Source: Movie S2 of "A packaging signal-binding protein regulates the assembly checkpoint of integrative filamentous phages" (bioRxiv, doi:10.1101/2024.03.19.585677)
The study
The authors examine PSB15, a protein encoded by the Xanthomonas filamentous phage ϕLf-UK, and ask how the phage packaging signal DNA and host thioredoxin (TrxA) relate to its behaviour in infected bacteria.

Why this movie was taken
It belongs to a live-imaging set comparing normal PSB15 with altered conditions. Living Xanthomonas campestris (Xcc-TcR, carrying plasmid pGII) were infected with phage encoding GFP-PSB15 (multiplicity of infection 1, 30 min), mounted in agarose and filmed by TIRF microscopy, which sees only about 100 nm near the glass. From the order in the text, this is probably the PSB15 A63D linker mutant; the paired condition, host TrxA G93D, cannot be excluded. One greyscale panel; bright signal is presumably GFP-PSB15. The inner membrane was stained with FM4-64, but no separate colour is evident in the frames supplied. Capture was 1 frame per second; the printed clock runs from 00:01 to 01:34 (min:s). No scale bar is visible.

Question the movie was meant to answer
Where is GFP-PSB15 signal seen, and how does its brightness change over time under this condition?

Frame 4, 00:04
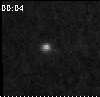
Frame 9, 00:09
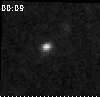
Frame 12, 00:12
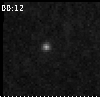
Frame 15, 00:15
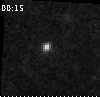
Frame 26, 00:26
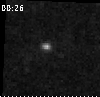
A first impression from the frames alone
GFP-PSB15 stays in one focus until the recording ends, at least about 90 s, with no complete release. Seen: the focus is clear by 00:04 and still present at 01:34; it dims at times but never disappears. My earlier notes record the first movie of this set, probably normal PSB15, as brightening equally fast but staying bright for only about seven seconds. Inference: the altered condition, probably A63D, leaves arrival intact and slows or blocks hand-off. If PSB15 must let go for the genome to be passed to the assembly complex, this would be a trapped intermediate. The dwell time is a lower bound because the movie ends first. It is one focus, and the condition is inferred from movie order.

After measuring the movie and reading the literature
Mutant phage protein stays at bacterial cell pole
In one filmed cell, a phage protein that cannot bind the host's thioredoxin stays as one bright spot until the 94-second film ends, while the normal protein leaves in about eight seconds; the source paper already reports this.

Filamentous phages leave living bacteria by threading their DNA through the envelope. In this Xanthomonas phage, PSB15 brings the genome to the inner membrane, and the question is what makes it let go. The first reader saw a PSB15 spot that stayed until the film ended and guessed that release was blocked.

First, what cannot be tested here: there is one A63D cell, no photobleaching recovery, and no image of DNA or coat protein. The claim about cause therefore leans on the authors' data.

The observation holds for that cell. Mean spot brightness rises over four frames and stays above half of its near-maximal value in every frame from 4 to 94; by brightest pixel there is one break at that level. Its minimum after arrival is 43 units, against at most 7 in five background apertures. It dims by about 18% after 73 s. The clip was registered on the spot, so movement cannot be judged.

The same measure finds departures. The bright phase ends within the clip in four of five other movies: wild type at 10 s, T7A at 21 s, F15A and the packaging-signal-negative phage at about 27 s. Only the thioredoxin G93D host repeats the long stay. Some results soften the contrast. The G93D spot loses about half its brightness after 50 s and is unbroken only at a low threshold. F15A leaves a dim remnant, and signal returns in wild type and T7A after the first departure.

The supplement names this film as A63D. The best explanation is the authors' own: thioredoxin binding normally releases PSB15 from the membrane, and A63D cannot bind it. A63D is not pulled down with thioredoxin or stripped from liposomes by it, yet reaches the inner membrane and brings down phage DNA there. Its DNA and membrane binding are normal, while phage output is ten-thousandfold lower.

The interpretation is partly supported. Intact arrival and delayed release are supported. A trapped intermediate of genome transfer in this spot is inferred, and a lasting spot does not show that the same molecules stay.

The finding is not new. The paper reports mean dwell of 8.23 s for wild type and more than 50 s for A63D and G93D, citing these films; Figure 6 shows this cell and plots this trace. The stated capture of 30-60 s is shorter than these films, and the plotted A63D trace runs to 100 s while the file ends at 94. These affect the precision of the long dwell, not its direction. The related M13 and f1 papers opened concern DNA delivery to the export complex in vitro or as a model.

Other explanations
1. Aggregate or debris (about 0.07): persistence fits; but the spot appears over about 4 s, fluctuates, lies at the cell pole in Fig. 6A, and unmutated PSB15 in the G93D host also persists. Not excluded for this cell. 2. Continued exchange, a steady polar pool with molecules arriving and leaving (about 0.3; compatible with the main explanation): 12% variation in frames 4-73, lag-1 correlation 0.48; S1 and S6 show that visits recur. Focus change would look the same. 3. Lower laser dose or bleaching difference (below 0.05): one 488-nm setting is given in Methods, and a fresh bright spot in wild type at 23 s shows excitation was on after the first was lost. 4. A long example chosen as representative (about 0.2 as an exaggeration): the paper's mean is above 50 s. 5. Focus or TIRF-depth change as the cause of the brief dips only (about 0.3).

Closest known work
Nearest: the source preprint, 10.1101/2024.03.19.585677 (opened): same movie, same trace, same conclusion; nothing in the main finding is left as new. PMC9228878 (opened at passages): M13 G5p-coated DNA binds reconstituted G1p/G11p in liposomes; shared theme of bringing the genome to the membrane, but in vitro and without PSB15 or dwell times. PMC10175506 (opened at passages): f1 structure and a model of pV delivery and packaging-hairpin recognition; no live dwell times. PMC5408679 (abstract only): gp1 Walker motifs in assembly. Seven searches returned no other live dwell-time study of a filamentous phage assembly protein, within open PubMed Central titles and abstracts.

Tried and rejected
Spliced or repeated frames: none found. Simple defocus: brightness and width only weakly correlated. Bleaching as the reason the wild-type spot vanishes: the A63D spot outlasts it about elevenfold (92 against 8 frames). Threshold choice as the cause of the long A63D dwell: unbroken at 20-50% by mean brightness, one break at 50% by brightest pixel; the G93D dwell, by contrast, does depend on threshold. A shared dip at 52 s in the A63D and G93D traces: present in both, but detrended correlation is 0.29 and only A63D recovers, so treated as coincidence without a formal test. Background apertures as negative control never exceeded 7.0.

